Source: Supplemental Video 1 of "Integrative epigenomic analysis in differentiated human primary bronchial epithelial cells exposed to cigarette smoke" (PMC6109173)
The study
The authors grow primary human bronchial epithelial cells from healthy non-smoking donors on porous Transwell inserts at an air-liquid interface (medium below, air above), a method meant to make them form an airway-like layer. They then expose such cultures to air or cigarette smoke and profile a histone mark and gene expression.

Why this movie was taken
It is part of the basic description of the culture model, before the smoke experiments. It is a single panel, apparently a transmitted-light view of the living cell layer, with no fluorescent marker described. The culture is probably unexposed, but the paper does not state the treatment, donor or exact culture day for this movie; other checks of the model were made at about 21 days after airlift. The file has 158 frames of 640 by 480 pixels. Frame interval, magnification and scale are not given, and no clock or scale bar is visible in the first and last frames.

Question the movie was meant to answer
What, if anything, changes or moves in the living cell layer over the recording, where, and in what manner?

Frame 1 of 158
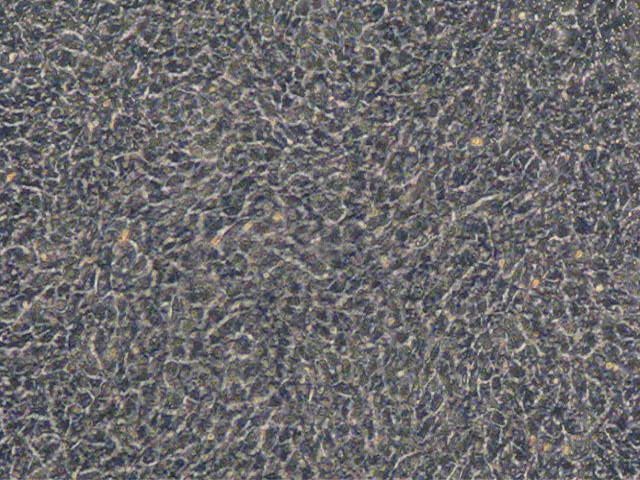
Human bronchial epithelial cells have formed a crowded, continuous sheet on their porous insert, with no gap or wound in view. Phase-like contrast from differences in refractive index outlines many closely packed cells with bright edges. Most are compact and polygonal, while some patches are elongated and share an orientation, perhaps because the cells aligned as they packed together.

In other air-liquid interface cultures, basal cells fed from below divide and differentiate into ciliated and secretory cells, joined by tight junctions into a pseudostratified barrier. Secretory cells release mucus, and ciliated cells beat many motile cilia, driven by axonemal dynein, to carry that mucus and trapped particles along. This is the clearance system that cigarette smoke can impair, so the model needs working cilia before it is exposed.

A still frame cannot show whether that machinery runs here. Individual cilia are not resolved, and the mottled texture could come from apical surfaces, cell contents or overlapping layers. Small refractile bodies scattered over the sheet are probably shed or rounded cells, secretions or debris. The test is whether some sites flicker rapidly in place, as beating cilia would, or surface material is carried along while the cell borders stay put.

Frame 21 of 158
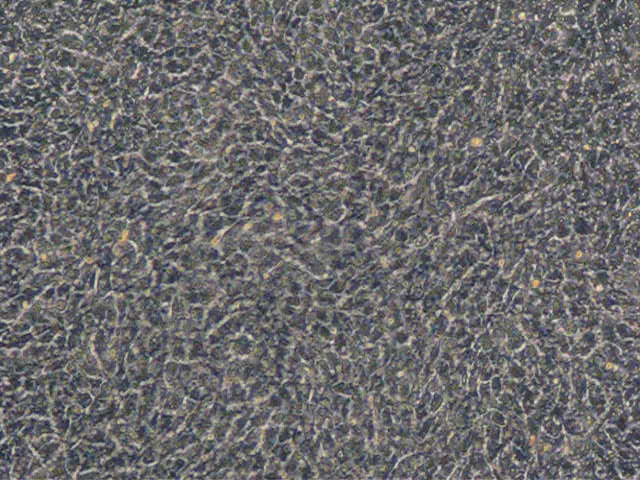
Scattered ciliated cells are beating. About 40 spots, each roughly the size of one cell or a few, brighten and darken in place again and again over these 20 frames, most about once every four to seven frames, so that a typical one completes three or four cycles. Single cilia are not resolved, so their identity is inferred, but a regular rhythm confined to cell-sized patches of a still sheet is what dynein-driven tufts on multiciliated cells should give. Video noise affects the whole layer and carries no such local rhythm.

The cells around them keep their neighbours and borders, and none visibly divides, rounds up or leaves. The refractile bodies also keep their places, so no mucus stream is carrying them; they are probably stuck to the surface or lodged in the layer.

The frame interval is unknown, so the beat cannot be given per second. In other human airway epithelia it averages about 11 Hz in brushed cells [PMC8469815] and 18 Hz in warmed cultures [PMC5799192]. If the camera was slow, the true beat could be faster than the rhythm seen.

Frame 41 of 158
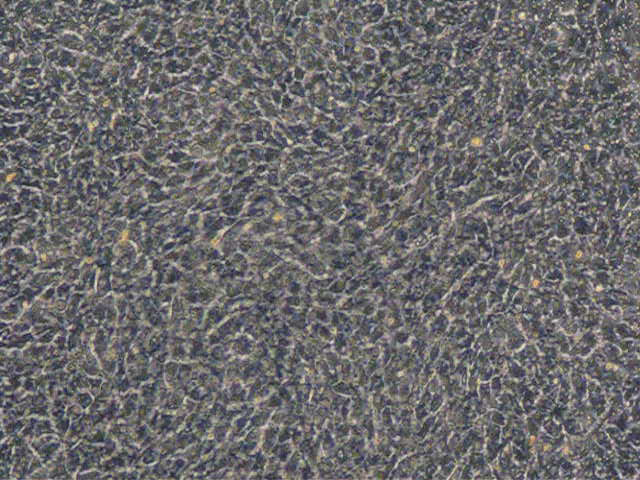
The same scattered ciliated cells go on beating. The flickering spots stay on the same cells as before, so this is a property of particular cells, probably those that have become multiciliated, while most of the sheet between them stays quiet.

The cells do not beat together: at any moment some spots are bright while others are dark, and no wave of activity passes across the layer. With cilia on scattered cells, neighbours are probably too far apart to couple their strokes through the fluid. In other bronchial cultures, cilia on one cell share a frequency [PMC5799192], which fits each spot keeping its own rhythm.

The cells keep their outlines and the refractile bodies stay beside them, so this beating moves nothing large enough to see. In cultures that still had few ciliated cells, added beads also showed no significant motion [PMC5799192]; sparse cilia may explain the lack of transport here. The stillness of the borders fits a confluent, probably jammed layer, though slow migration could be missed in a short recording.

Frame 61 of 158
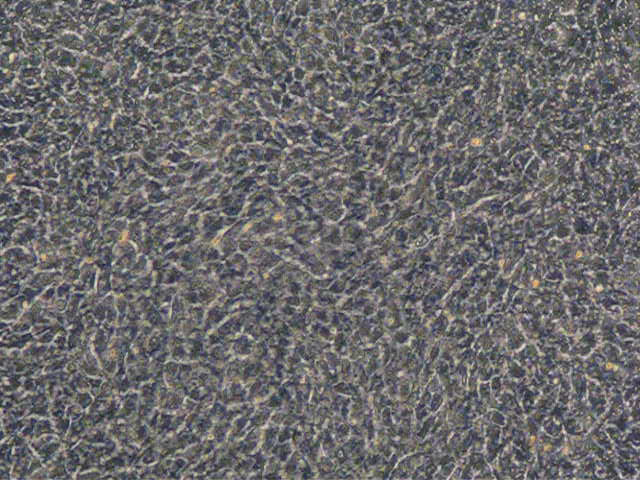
The ciliated cells keep beating at the same sites while the sheet around them holds its borders and neighbours. Within several sites, neighbouring parts brighten at different moments instead of all together. That could be tufts sweeping across the apical surface, or cilia on one cell following one another in sequence, but it cannot be resolved into separate strokes here.

A small looped structure, with a bright rim and a dark edge, lies beside the elongated cells near the middle of the layer. It has had this form from the start and does not travel, swing or change shape. One of the beating cells lies just beyond its tail, so a loose strand there might be expected to rock. Its stillness suggests that it is firmly held: a bit of secretion or debris stuck to the surface, or a folded cell edge.

The refractile bodies also stay beside the same cells. Active cilia without visible transport fit patches that stir fluid locally but lack a shared direction, or sticky material that holds particles in place.

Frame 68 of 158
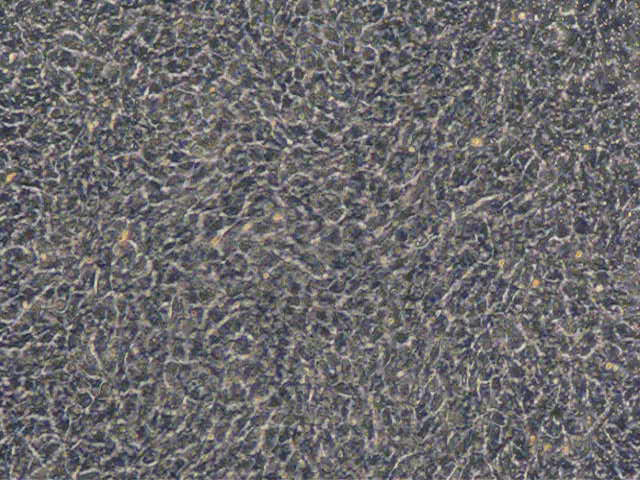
A ciliated cell completes a beat cycle here, and almost every frame can be followed. Just above a long, bright cell border that curves around a rounded cell, its surface is bright in frames 61 and 62, dark in 64 and 65, bright again in 66 and 67, and dimming by 68. The border below it does not move, so the flicker comes from the cell's surface and not from the cell being displaced. It is the strongest of the beating sites, perhaps because its tuft is dense or sits well in focus.

Other scattered sites cycle at their own moments, while the cells between them show only unpatterned image noise. That mosaic is expected where ciliated cells are a minority among basal and secretory cells, although no marker identifies the quiet cells.

The looped structure beside the elongated cells keeps its place and form, and the refractile bodies stay beside the same cells. Beating therefore still moves no visible material across the layer.

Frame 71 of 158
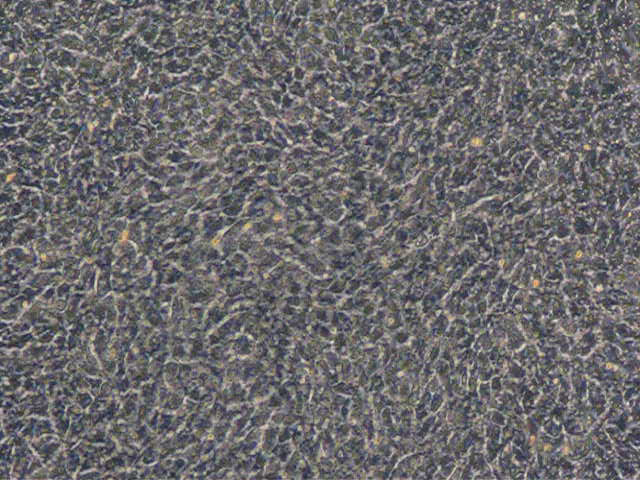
The ciliated cell above the curved border goes through the dark part of its cycle in frames 69 and 70 and is bright again at 71, five frames after its previous brightening. The repeat comes on time, which supports a regular beat over chance flicker. Three steps are too short for most other sites to complete a cycle, but many still change more than the quiet cells around them.

The fine bright grains crowded over one corner of the layer give a sensitive test of flow. A beating site lies near their edge, yet the grains show no shared drift. Loose particles beside active cilia should be stirred, so these are probably stuck in mucus or to the cell surface, or lie below the cilia in the cells or insert. The looped structure also keeps its form. The cilia are working, but nothing visible is being cleared by them here.

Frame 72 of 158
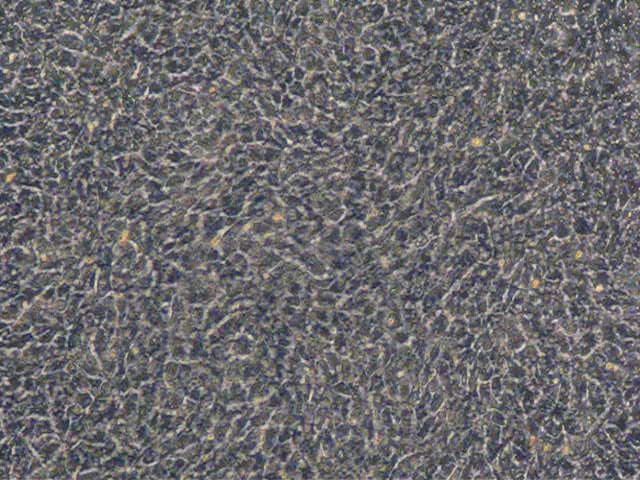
The ciliated cells advance by about a fifth of a cycle in this single step. The cell above the curved border nears its brightest phase again, and a number of other scattered sites change more than the quiet cells beside them. The rest of the sheet varies no more than in any other step, so there is no layer-wide change to explain, and the activity remains patchy, as expected for tufts on separate cells.

The cells keep their borders and neighbours, the elongated cells hold their orientation, and the refractile bodies stay beside the same cells. The looped structure beside the elongated cells is also unchanged.

One step cannot show a rhythm by itself, but it falls where the earlier cycles of these cells would place it. It says little about slow transport.

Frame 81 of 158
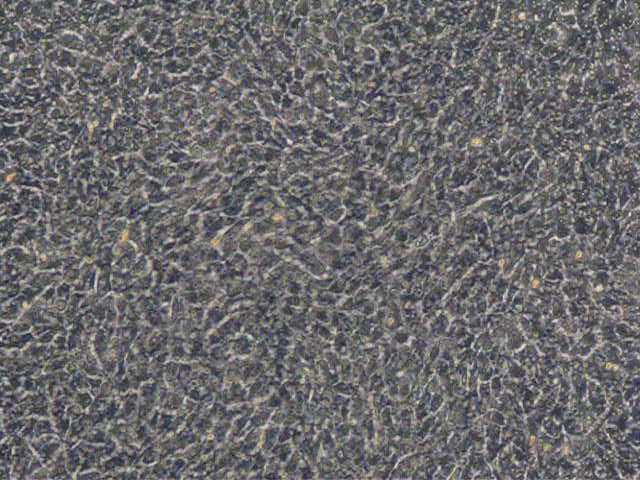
A ciliated cell beats close to the rounded cell with a refractile body at its edge. It lies just beyond that body, on the side away from the rounded cell, and is brightest near frames 72, 76 to 77 and 81, nearly two regular cycles. The ciliated cell above the distant curved border keeps a similar pace but peaks at other moments, so the two are not driven together.

The rounded cell itself stays locked in place: its borders, the long curved edge just below it and its attached body keep their positions. Small bright points between the borders below it come and go, but with no rhythm, so they are image noise and not a ciliated site.

The contrast between these two places is useful. Beating belongs to certain cells, while cells within a few diameters are quiet, as in an epithelium where ciliated cells are scattered among other types. No cell divides, extrudes or trades neighbours, and no surface material is carried along.

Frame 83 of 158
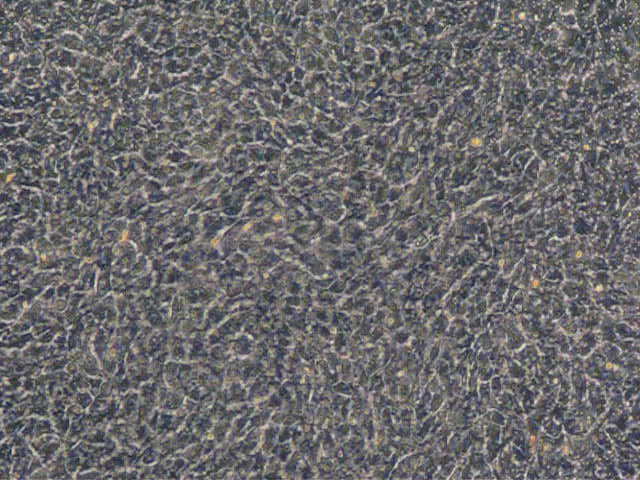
The ciliated cells pass through different parts of their strokes over these two steps. The one beside the refractile body dims steadily, while the one above the distant curved border brightens and then begins to dim. Such opposite changes at two sites show cells running on their own rhythm, and a change in the image as a whole could not produce them.

The proposed site among the borders below the rounded cell has no rhythm and remains unsupported. The layer as a whole changes no more in these steps than in others.

The rounded cell keeps its attached body, and the curved edge below it and the ring-shaped border nearby stay in register. Three frames hold less than half a beat for most cells, so they cannot show a full cycle. They do show a layer whose cell bodies stay fixed, probably by crowding and junctions, while the surfaces of a few of them move.

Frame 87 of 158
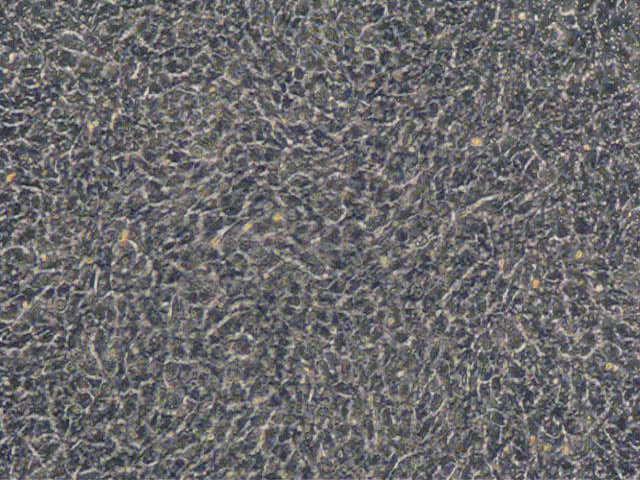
The ciliated cell beside the refractile body goes through most of one beat in these five frames: dark at 84, bright at 86 and dimming by 87. The cell above the distant curved border is dark at 85 and bright at 87, so it follows its own timing.

The refractile body at the rounded cell's edge is a useful local probe, because it lies close to this active tuft. A loosely tethered particle there might rock with each stroke, yet the body shows no such rhythm, and neither do the short straight edge beside it or the long curved edge below. It is therefore probably bound firmly in mucus or to the cell, or embedded in the layer below the reach of the cilia.

No cell divides, extrudes or slips past a neighbour. Small contrast changes in other refractile bodies follow the noise of the whole picture and give no sign of secretion.

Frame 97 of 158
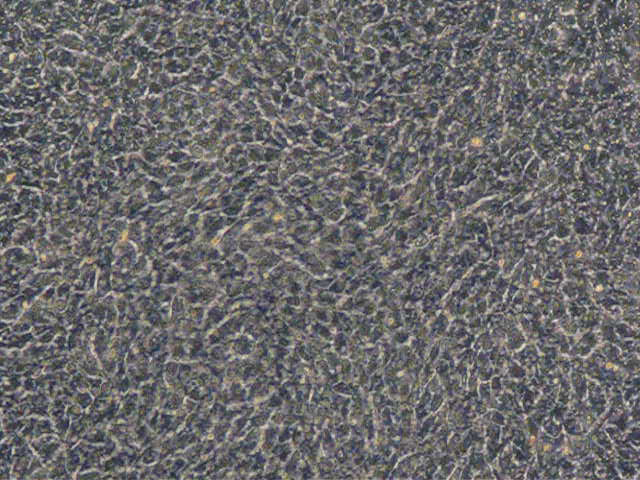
The ciliated cells beat about twice more over these ten frames, at the same scattered sites and with unchanged rates. The one beside the rounded cell brightens again near frames 91 and 96. This persistence suggests motile cilia with a steady energy supply, not passing flicker.

Compact polygonal cells elsewhere keep their scalloped borders, with the same junctions and curvature, so no cell is visibly contracting, swelling, dividing or being squeezed out. This fits a crowded layer whose neighbours hold one another in balance, although so short a record cannot show slow remodelling.

Three refractile bodies among these cells keep their spacing from one another and from the nearby borders. Mucus carried as a raft would shift them together against the cells, and local stirring would change the gaps between them; neither is seen. They are probably stuck to the surface or embedded, so they report poorly on any fluid that the cilia move above them.

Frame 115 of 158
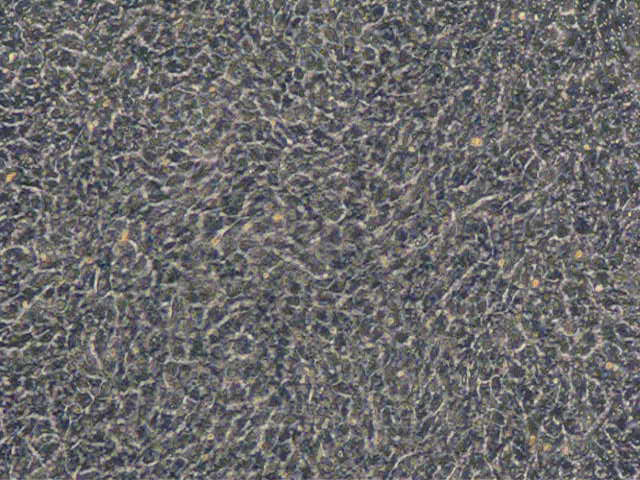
Ciliated cells continue to beat, about three cycles for a typical site over these 18 frames, while the cells themselves stay put. Where elongated cells meet compact ones, the elongated cells keep their ends and orientation, neither lengthening nor sliding along their shared axis as crawling cells would. Their alignment is therefore probably left from earlier packing. In other bronchial layers, elongated shape goes with an unjammed, migrating state [PMC7026004], so the unknown frame interval leaves slow migration open.

A rounded cell above them shows its paired curved borders more or less completely from frame to frame, but the arcs neither close in nor spread. This is contrast noise, not a cell rounding for division or being extruded. The refractile bodies around it keep their spacing, so no mucus flow is visible.

Focal depth matters for what is counted. The sharp borders show that the cell layer is in focus, and in a pseudostratified layer cilia could lie just above that plane. Tufts that are weak or out of focus could be missed, so the visible sites may be a minimum.

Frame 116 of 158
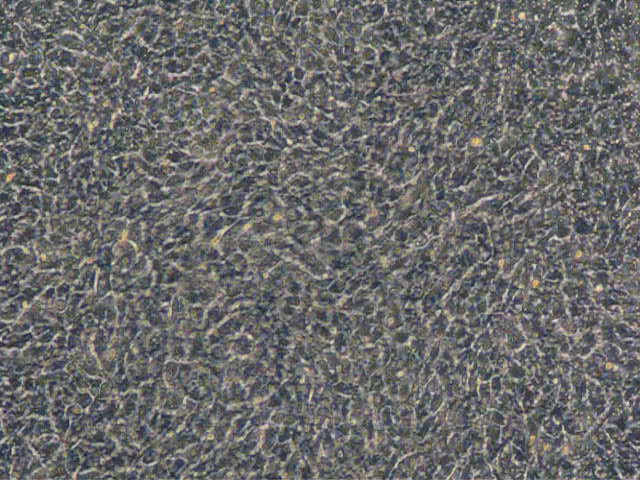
The ciliated cells move on by about a fifth of a beat in this single step, too little to show a cycle; some of the known sites still change more than the quiet cells around them. Among the compact cells beside the elongated patch, the curved borders keep their junctions and the refractile bodies hold their spacing. No cell divides, extrudes or changes neighbours, and no surface material is carried along.

The whole layer changes slightly more than in a usual step, because everything in view shifts together by a very small amount, as if the insert or stage trembled. Cells and bodies do not move relative to one another, so this is neither contraction nor mucus flow.

The step therefore adds little on beating and nothing for transport. It does show that the sheet and its attached bodies move as one piece, as expected of cells held by packing and junctions with particles stuck to or within them.

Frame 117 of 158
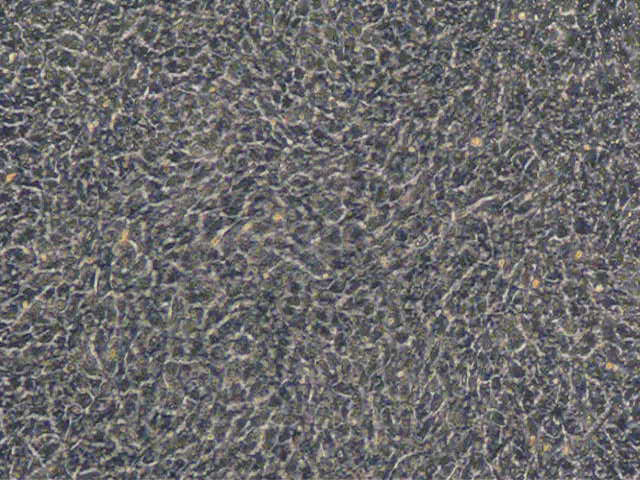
The ciliated cells again advance by a fraction of a beat, with the changes still patchy, while the epithelial sheet keeps its arrangement. Compact cells hold their scalloped borders, the elongated cells above them stay aligned, and the refractile bodies keep their spacing, so neither cell rearrangement nor mucus transport is visible.

The small structure beside the elongated cells has the same looped outline and dark rim in both frames. Its change over this step is no greater than its usual noise, so there is no sign of a stroke or of rocking. It remains best read as held secretion or debris, or a folded cell edge.

The active cell near its tail is a separate site. That a structure so close to beating cilia keeps its shape suggests that it is firmly attached, or that the fluid moved by that tuft does not reach it with enough force.

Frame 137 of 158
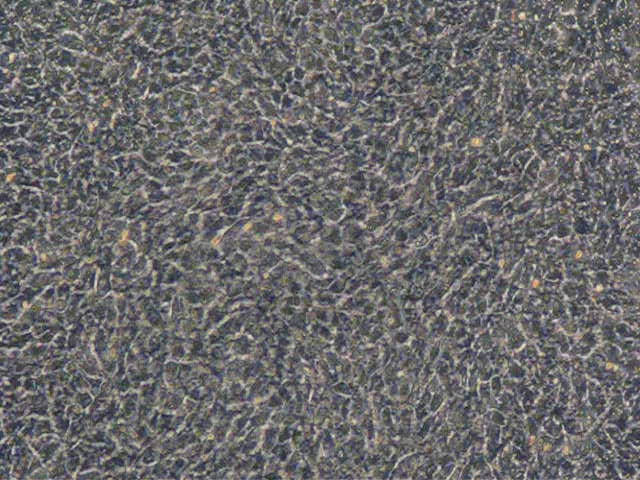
The ciliated cells complete several more beats over these 20 frames, at the same sites. Several lie among the compact cells below the elongated patch, close to one another, yet they keep slightly different rates. Even near neighbours are therefore not locked to a common rhythm, which would make it hard for them to drive mucus in one direction.

The compact cells keep the same curved borders and meeting points, and the refractile bodies among them hold their spacing, so neither cell rearrangement nor carried mucus is visible. The looped structure beside the elongated cells also keeps its outline and position; its inner bright points vary only with the image noise.

What persists is a layer stabilised, probably, by crowding and junctions, in which a minority of cells have working cilia. Whether more cells would join as the culture matures cannot be told from this recording.

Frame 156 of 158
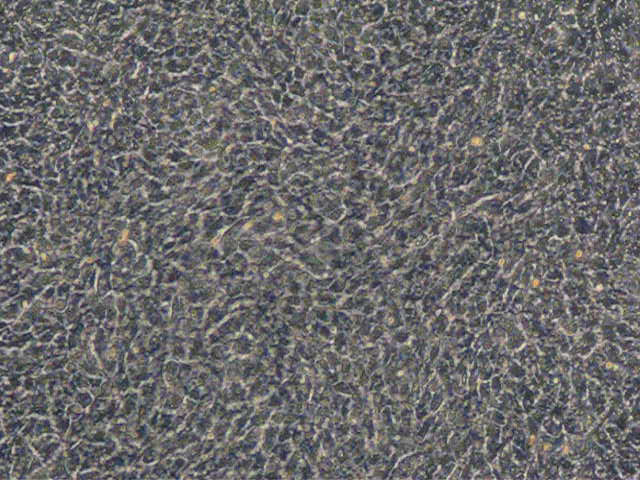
The ciliated cells keep beating through these 19 frames, close to the end of the recording, at the same sites and with much the same rhythm as at the start. Such steadiness suggests that nothing in the recording itself, such as cooling or drying, slowed them appreciably, if it lasted long enough for that to happen.

Around the elongated cells, the curved border and the long oblique edge below it keep their places relative to each other, and the refractile bodies beside them hold their spacing. No cell divides, is extruded or changes neighbours. The looped structure keeps its outline throughout and does not turn into a plain fleck.

Toward the end of the interval the whole view begins to shift very slightly, with cells and bodies together. This is probably the insert or stage moving, since migration or mucus flow would move some parts against others. The layer remains confluent, with active cilia and no visible clearance.

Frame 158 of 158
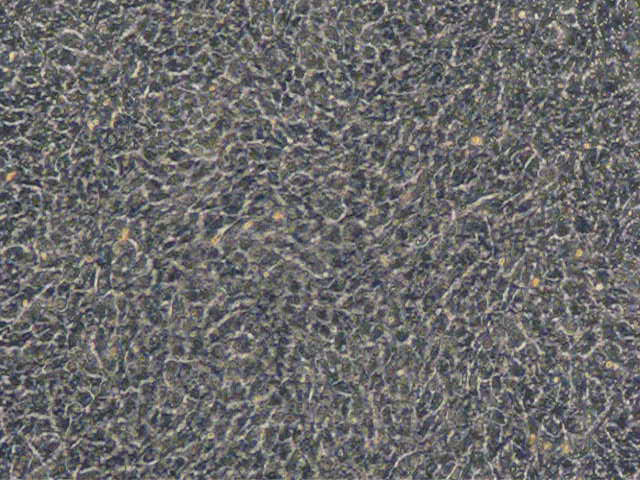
The epithelial sheet slides as one piece in these last two steps. Cell borders, refractile bodies and the looped structure all shift together by about one pixel or less and keep their spacing, so this is the insert or stage moving as the recording ends, not migrating cells or flowing mucus.

The shift adds change everywhere, and two steps are less than half a beat, so most ciliated cells cannot be told apart from their surroundings here. Nothing suggests that they have stopped.

The looped structure keeps its form, which again makes held secretion, debris or a folded edge more likely than a tuft. The recording leaves a crowded layer, probably held by crowding and junctions, in which scattered ciliated cells beat each at its own pace and move no visible particles. A known frame rate would turn that rhythm into a beat frequency, and free tracer particles would show whether fluid moves above the layer.

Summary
Human bronchial epithelial cells form a continuous, crowded sheet on the insert, and scattered cells in it have beating cilia. About 40 spots, each the size of one cell or a few and together about 5% of the view, brighten and darken in place from start to end. Most repeat every 4.5 to 7.5 frames (median about 5), each keeping its own rate. A few are slower, one about every 15 frames. The spots are out of phase with one another. Single cilia and markers are not visible, so dynein-driven beating of multiciliated cells is inferred from the rhythm, size and fixed place of the spots.

The cells kept their borders and neighbours, patches of elongated cells kept their orientation, and no division, extrusion or gap was seen. Refractile bodies, fine grains and a looped structure beside the elongated cells stayed in place, even close to active cells, so they are probably bound or embedded. In the last frames, mostly after frame 156, the whole view shifted by about one pixel, as a moving insert or stage would do.

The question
The movie shows local, rhythmic motion on a still cell layer. What moves is the surface of scattered cells, in place and periodically; the same sites appear in the first and second halves. Image noise does not explain it, because the rhythm is confined to cell-sized patches with different rates and phases. What does not move is the layer itself or any resolvable particle, so mucus transport is not shown. In cultures with few ciliated cells, added beads likewise did not move significantly [PMC5799192], and sparse, uncoordinated beating may explain the lack of transport here. The frame interval is unknown. At 30 frames per second, the median would be about 5 to 6 Hz, below the 18 Hz measured in control cultures at 37 °C [PMC5799192]; a cooler culture or an undersampled faster beat could explain that. Slow migration and flow of clear fluid also remain possible.

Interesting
1. Each ciliated cell keeps its own rate and phase, even where several lie near one another. Separation, too little mucus to couple them, or differences in maturity could explain this. Confidence in the independence is high, in its cause low. Imaging at 100 or more frames per second over successive days, followed by acetylated tubulin staining of the same sites, would show whether rates converge as ciliated cells become denser.

2. Particles close to beating cells do not move. They may be held in mucus, stuck to cells, or below the cilia. Their stillness is clear; the reason is not. A gentle apical wash, mucin staining and added fluorescent beads would show whether fluid moves and what holds the particles.

3. Elongated, aligned cells lie among compact ones throughout. In other bronchial layers elongation accompanies unjamming and migration [PMC7026004], but these cells do not visibly move. They may record earlier streaming, or local differences in tension or differentiation. The pattern is clear; its cause is uncertain. Time-lapse over days, then staining for KRT5, cilia and junctions, could separate these.

